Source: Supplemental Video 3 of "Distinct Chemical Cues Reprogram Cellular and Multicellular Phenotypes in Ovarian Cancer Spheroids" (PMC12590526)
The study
The authors grow human ovarian cancer cells (OVCAR-3) in non-adherent suspension culture, where they aggregate into solid masses ("moruloids") and, by about day 9-10, into hollow spheroids ("blastuloids"): a central fluid-filled lumen surrounded by cells, with an outer extracellular matrix coat. They change the chemistry of the medium and film the spheroids.

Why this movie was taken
It belongs to the experiments on calcium. E-cadherin junctions between cells need calcium, and EDTA binds calcium and removes it from the medium. Here a blastuloid with a well-formed lumen is kept in nutrient medium with 2 mM EDTA, the high dose in the study. The images are greyscale transmitted light, with no fluorescent marker shown. Single panel; 19 frames, with a printed clock running from 0 to 36 min (about 2 min per frame if evenly spaced). The exact moment of EDTA addition relative to 0 min is not stated. Scale bar 50 µm.

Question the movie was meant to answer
Does strong calcium chelation affect the form of a blastuloid, its lumen and the contacts between its cells, and if so, how and over what time?

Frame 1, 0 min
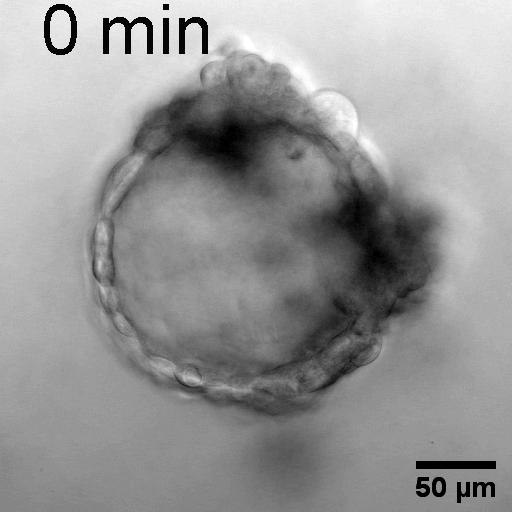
The blastuloid is a sealed, fluid-filled epithelial cyst, and at 0 min it is still inflated. Its lumen is about 150 µm across and is bounded along one flank by what looks like a single layer of cells roughly 10-15 µm thick. These cells are stretched along the circumference and joined end to end, as expected of a sheet under tension around a pressurised cavity. Elsewhere the wall is thicker and absorbs or scatters more light, probably because cells are piled in several layers there. Rounded cells or blebs, one about 30 µm across, already bulge from this thicker side, so either the surface was uneven from the start or EDTA has already begun to act; one frame cannot tell.

E-cadherin ectodomains lose their rod shape and their grip on each other when EDTA removes calcium (PMC7552386), while cortical actomyosin pulls on the junctions from inside. Tight junctions hold back luminal fluid. The outer matrix coat, not distinguishable here, also matters: digesting it with collagenase costs most OVCAR-3 blastuloids their cavity (PMC11949850). Chelating calcium with 2 mM EDTA tests whether the calcium-dependent contacts are needed as well. Untreated blastuloid lumens fluctuate in size (PMC8358442), so shrinkage alone would not prove junction failure; clefts and separation between cells would be the more telling sign.

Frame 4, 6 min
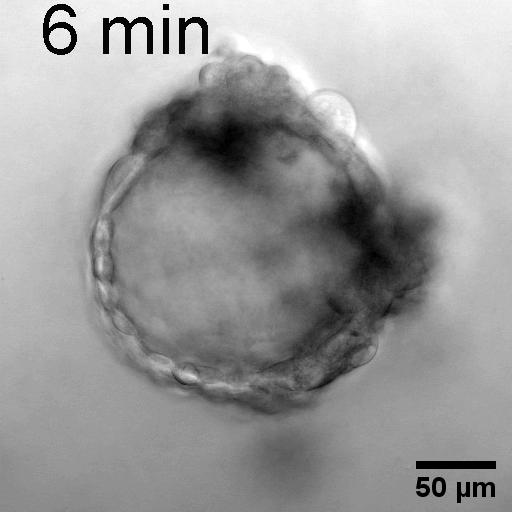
The blastuloid still holds its fluid after 6 min: the lumen stays open at its starting width, and the wall remains continuous around it with no visible gap. Its overall diameter falls by no more than a micrometre or two. The single-layered flank is also almost unchanged: the long stretched cell keeps its thickness to within about 1 µm, and its neighbours are no more beaded than at the start. The only hint of change is where this cell meets the next one, where the outline moves out by 2-3 µm. A contact beginning to loosen could do this, but so could a small focus shift or rotation.

The rounded cells or blebs on the thicker side persist with little growth, so they are not a fast-developing response over this interval. Either the junctions have not yet lost enough calcium to fail, or partly weakened junctions, perhaps helped by the matrix coat, still carry the load. The frames cannot separate these.

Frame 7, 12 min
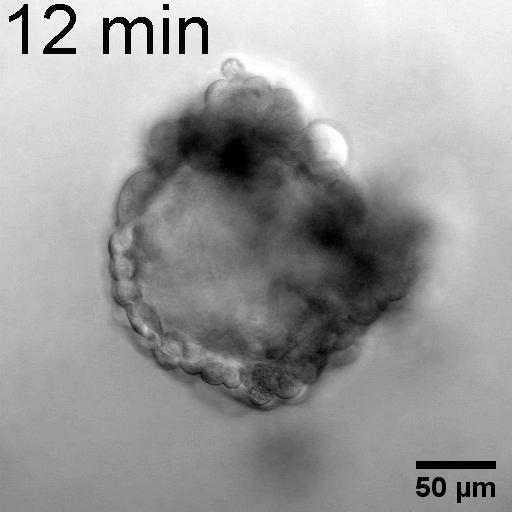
The blastuloid is now losing its luminal fluid and its wall cells are rounding up, the pairing expected if calcium-starved junctions both leak and loosen. After little change to 8 min, shrinkage and beading of the flank both begin by 10 min, and shrinkage is fastest from 10 to 12 min, when opposite walls each move inward by 5-6 µm. The lumen has narrowed from about 150 to about 115 µm, which would mean losing more than half its volume if it shrinks equally in depth.

The wall draws inward without a visible gap, so the fluid probably escapes between cells or through a breach outside the focal plane. In the single-layered flank, stretched cells become plump beads with clefts between neighbours, and the long stretched cell at its upper end shortens into a smooth outward dome about 25 by 35 µm. Relief of stretch thickens cells whenever a lumen shrinks, including in untreated blastuloids; the clefts suggest that cortical tension may also be overcoming weakened cadherin contacts.

The cells still remain together as a shell, held by residual adhesion, the matrix coat or both. A small rounded cell on the thicker wall comes into focus, but its blurred outline was there from the start, so it is not a newly formed bleb.

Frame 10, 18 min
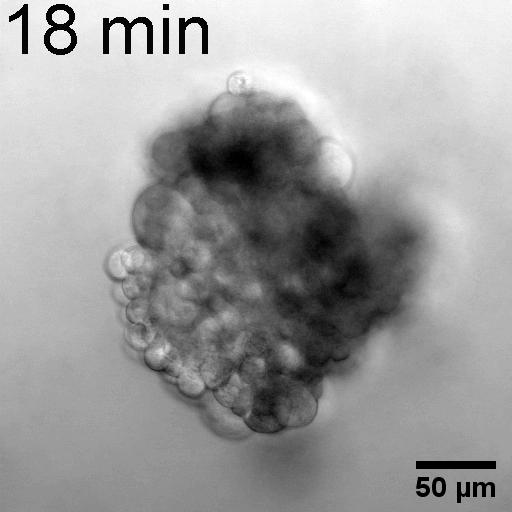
The blastuloid loses its cavity as an open space in this interval, and its epithelium is turning from a sheet into a loose pile of rounded cells. The lumen keeps narrowing to 16 min, while rounded cells begin to show across it. By 18 min they cover nearly all of it, leaving no clear lumen. They may be cells moving inward, or the walls above and below sinking into focus as fluid drains; either way the shell is collapsing.

The outer outline behaves differently: it stops shrinking at about 14 min, having lost roughly a sixth of its area, and then spreads slightly while the lumen is still closing. The wall is therefore no longer drawing in as one shell; its cells round up, fill the space the fluid leaves and bulge outward. In the single-layered flank, beads become near-spheres with deep notches, and two protrude outward, as expected if cortical tension now outweighs cadherin adhesion. None visibly detaches: residual adhesion or matrix probably still tethers them.

The smooth dome formed from the long flank cell grows from about 25 by 35 µm to 40 µm across, perhaps one very flat wall cell rounding up, a bleb or a pocket of trapped fluid. A second smooth body emerges below the lower edge as a widening, out-of-focus bulge, so this is not confined to one place.

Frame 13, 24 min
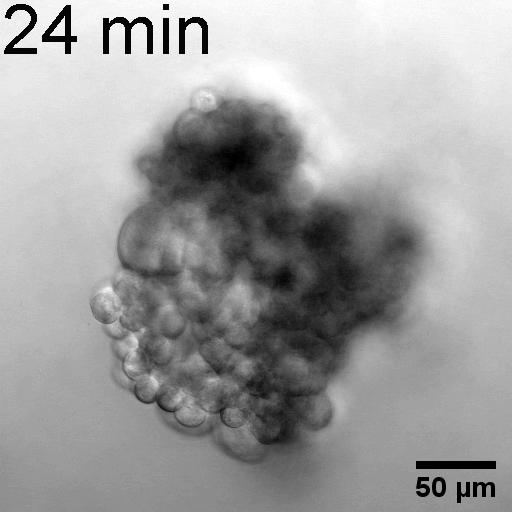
The blastuloid has finished losing its lumen and is now starting to lose its shape as a single body. No cavity reopens, and clefts between groups of cells deepen from about 22 min. By 24 min the dense upper mass is set off by a neck on one side and a widening gap from the dense side lobe on the other. The aggregate also turns, which may exaggerate the clefts, but the side lobe hardly follows, so the groups are probably shifting relative to each other. That would be expected if adhesion fails unevenly, leaving clusters joined by weaker bridges.

In the flank, cells stay as a string of near-spheres, and none visibly leaves. Rounding therefore seems nearly complete there, while residual contacts or matrix still tether the cells.

The smooth body enlarges slightly, to about 45 µm, and faint dividing lines appear on its inner side. It may therefore be several swollen cells or blebs pressed together rather than one rounded wall cell.

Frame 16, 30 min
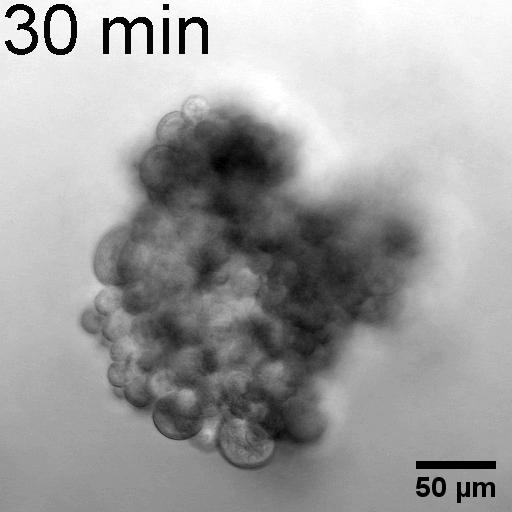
The collapsed blastuloid is now loosening slowly rather than falling apart. Its remaining groups shift and turn while still attached, and no lumen reopens. The upper mass and flank turn together by several micrometres while the dense side lobe moves only about half as far, which supports the idea of groups linked by weak bridges. Along one side of the upper mass, two or three rounded cells or blebs become distinct. On its other side, the large rounded body present from the start sinks behind the mass and fades from view by about 28 min. This fits turning, so the newly distinct cells need not be newly rounded.

The smooth body now sits further out, with a clearer boundary from the cells behind it. Two more large bodies, about 30-35 µm across, sharpen at the lower edge. One continues the out-of-focus bulge that began to emerge there during the collapse, and both were outlined by 24 min, so they mostly rolled into focus now rather than newly swelling. One has grainy contents, which fits a large or swollen cell better than an empty fluid pocket or a bleb, since blebs usually contain few organelles.

No cell visibly leaves. Calcium-independent adhesion, residual junctions or the matrix coat could provide this tether; the movie cannot tell which.

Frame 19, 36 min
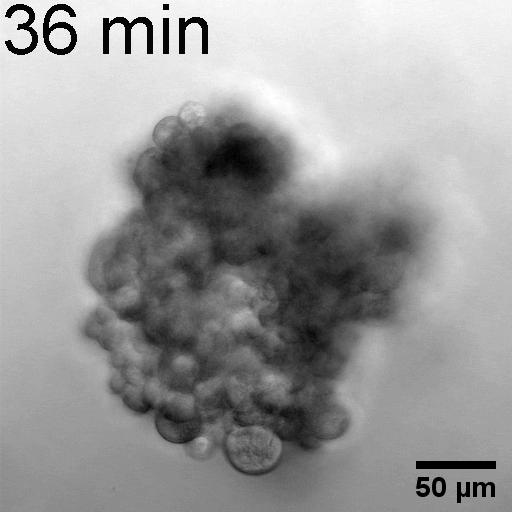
The collapsed blastuloid keeps loosening slowly, and at 36 min it is still one connected pile of rounded cells with no lumen. Along the lower edge, the grainy body moves outward by about 5 µm until nearly its whole outline is exposed, yet it stays about 35 µm across. It is therefore being displaced or rolled rather than swelling, still touching the mass. A neighbouring body protrudes about 15 µm further, and a cleft sharpens between the flank's string of cells and the group around the smooth body. Some of this is turning, since rounded cells also come into view over other bodies, but weak contacts would permit such sliding.

Over the whole movie, the lumen holds for about 8 min and is lost by 18 min; the outline is smallest at 14 min and then spreads by roughly 15% as the pile loosens and cell groups partly separate. Untreated blastuloids can also lose their lumen in one focal plane within about 40 min and take hours to reopen, so neither the collapse nor the absence of reopening by 36 min is specific to EDTA. The loss over about 8 min, the deep clefts and the continued spreading fit calcium-dependent junctions being needed to shape the epithelium. Residual adhesion or matrix probably still tethers the cells. EDTA also binds magnesium, and without a matched control or calcium restoration this movie cannot isolate cadherin.

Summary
A blastuloid is an epithelial cyst: cells joined side by side hold fluid in a cavity, and tension in the wall balances the pressure inside. Cadherins need calcium to resist the pull of cortical actomyosin, and in cultured epithelia calcium depletion makes cells take in their adherens and tight junction proteins while contractile actin rings form (PMC1444913).

With EDTA present, the blastuloid kept its roughly 150 µm lumen for about 8 min, with almost no change in its wall cells. By 10 min the flank began to bead, and by 12 min the lumen had narrowed to about 115 µm, with clefts between plump cells. By 18 min rounded cells covered the former cavity and the flank was a string of near-spheres. The fluid probably escaped between cells or through a breach out of focus, since no gap was seen. The outline was smallest at 14 min, about a sixth below its starting area, and then spread again by roughly 15% as the pile loosened. From about 22 min clefts deepened between cell groups, which then shifted slowly. At 36 min they were still one connected pile, probably tethered by residual adhesion or matrix.

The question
Yes, in form: under strong chelation this blastuloid loses its lumen and smooth wall, and its cells round up with reduced contact. The 0, 12 and 18 min frames show this clearly: open cavity, shrinking cavity with beaded wall, then no open cavity. The 30 and 36 min frames show partial separation without visible dispersal. The times count from the clock, not necessarily from EDTA addition.

The cause is answered only partly. Lumen loss alone is not specific: in the study's own movies an untreated blastuloid loses its lumen in one focal plane within about 40 min and reopens about 5 h later, with some rounding of its wall cells. In another, a lumen shrinks sharply within 30 min while E-cadherin stays at the cell contacts. So 36 min is too short to show that this collapse is irreversible. The loss over about 8 min, the deep clefts and the outward spreading point to weakened contacts. There is no matched control, lower dose, calcium restoration or junction marker here, and EDTA also binds magnesium. Cadherin failure is a well-motivated inference, not an observation.

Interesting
1. The lumen holds, then shrinks abruptly. Junctions may fail at a threshold, or EDTA may take minutes to penetrate; isolated E-cadherin ectodomains lose their rod shape within about 6 min of adding 5 mM EDTA (PMC7552386). The delay is clear, its cause uncertain. Imaging E-cadherin with a luminal dextran, and varying EDTA dose and myosin activity, would show whether leak or rounding comes first.

2. Cells stay together after the epithelium collapses. In ascites hepatoma cell islands, 2 mM EDTA for 20 min opened adherens junctions and desmosomes but left tight junctions intact (PMC2025499), so tight junctions are candidates here beside the matrix coat, any calcium-independent desmosomes and remaining cadherin. I am fairly sure the cells remain connected, but not how. Gentle shear, with matrix, tight junction and desmosome staining, would test this; restoring calcium would show whether the cyst can reseal. Collagenase could be added too, but it removes the lumen by itself (PMC11949850), so it needs its own control.

3. Smooth or grainy bodies 30-45 µm across appear at the edge, larger than the flank cells. They could be large or swollen cells, blebs, clusters or trapped fluid. One grew out of a long, stretched wall cell, or a few such cells, between 10 and 18 min; another emerged at the lower edge during the collapse and later turned into focus. A body of about 30 µm was already present at 0 min, so EDTA need not create them all. Their identity is a guess. Membrane, nuclear and viability dyes in confocal stacks would distinguish these.

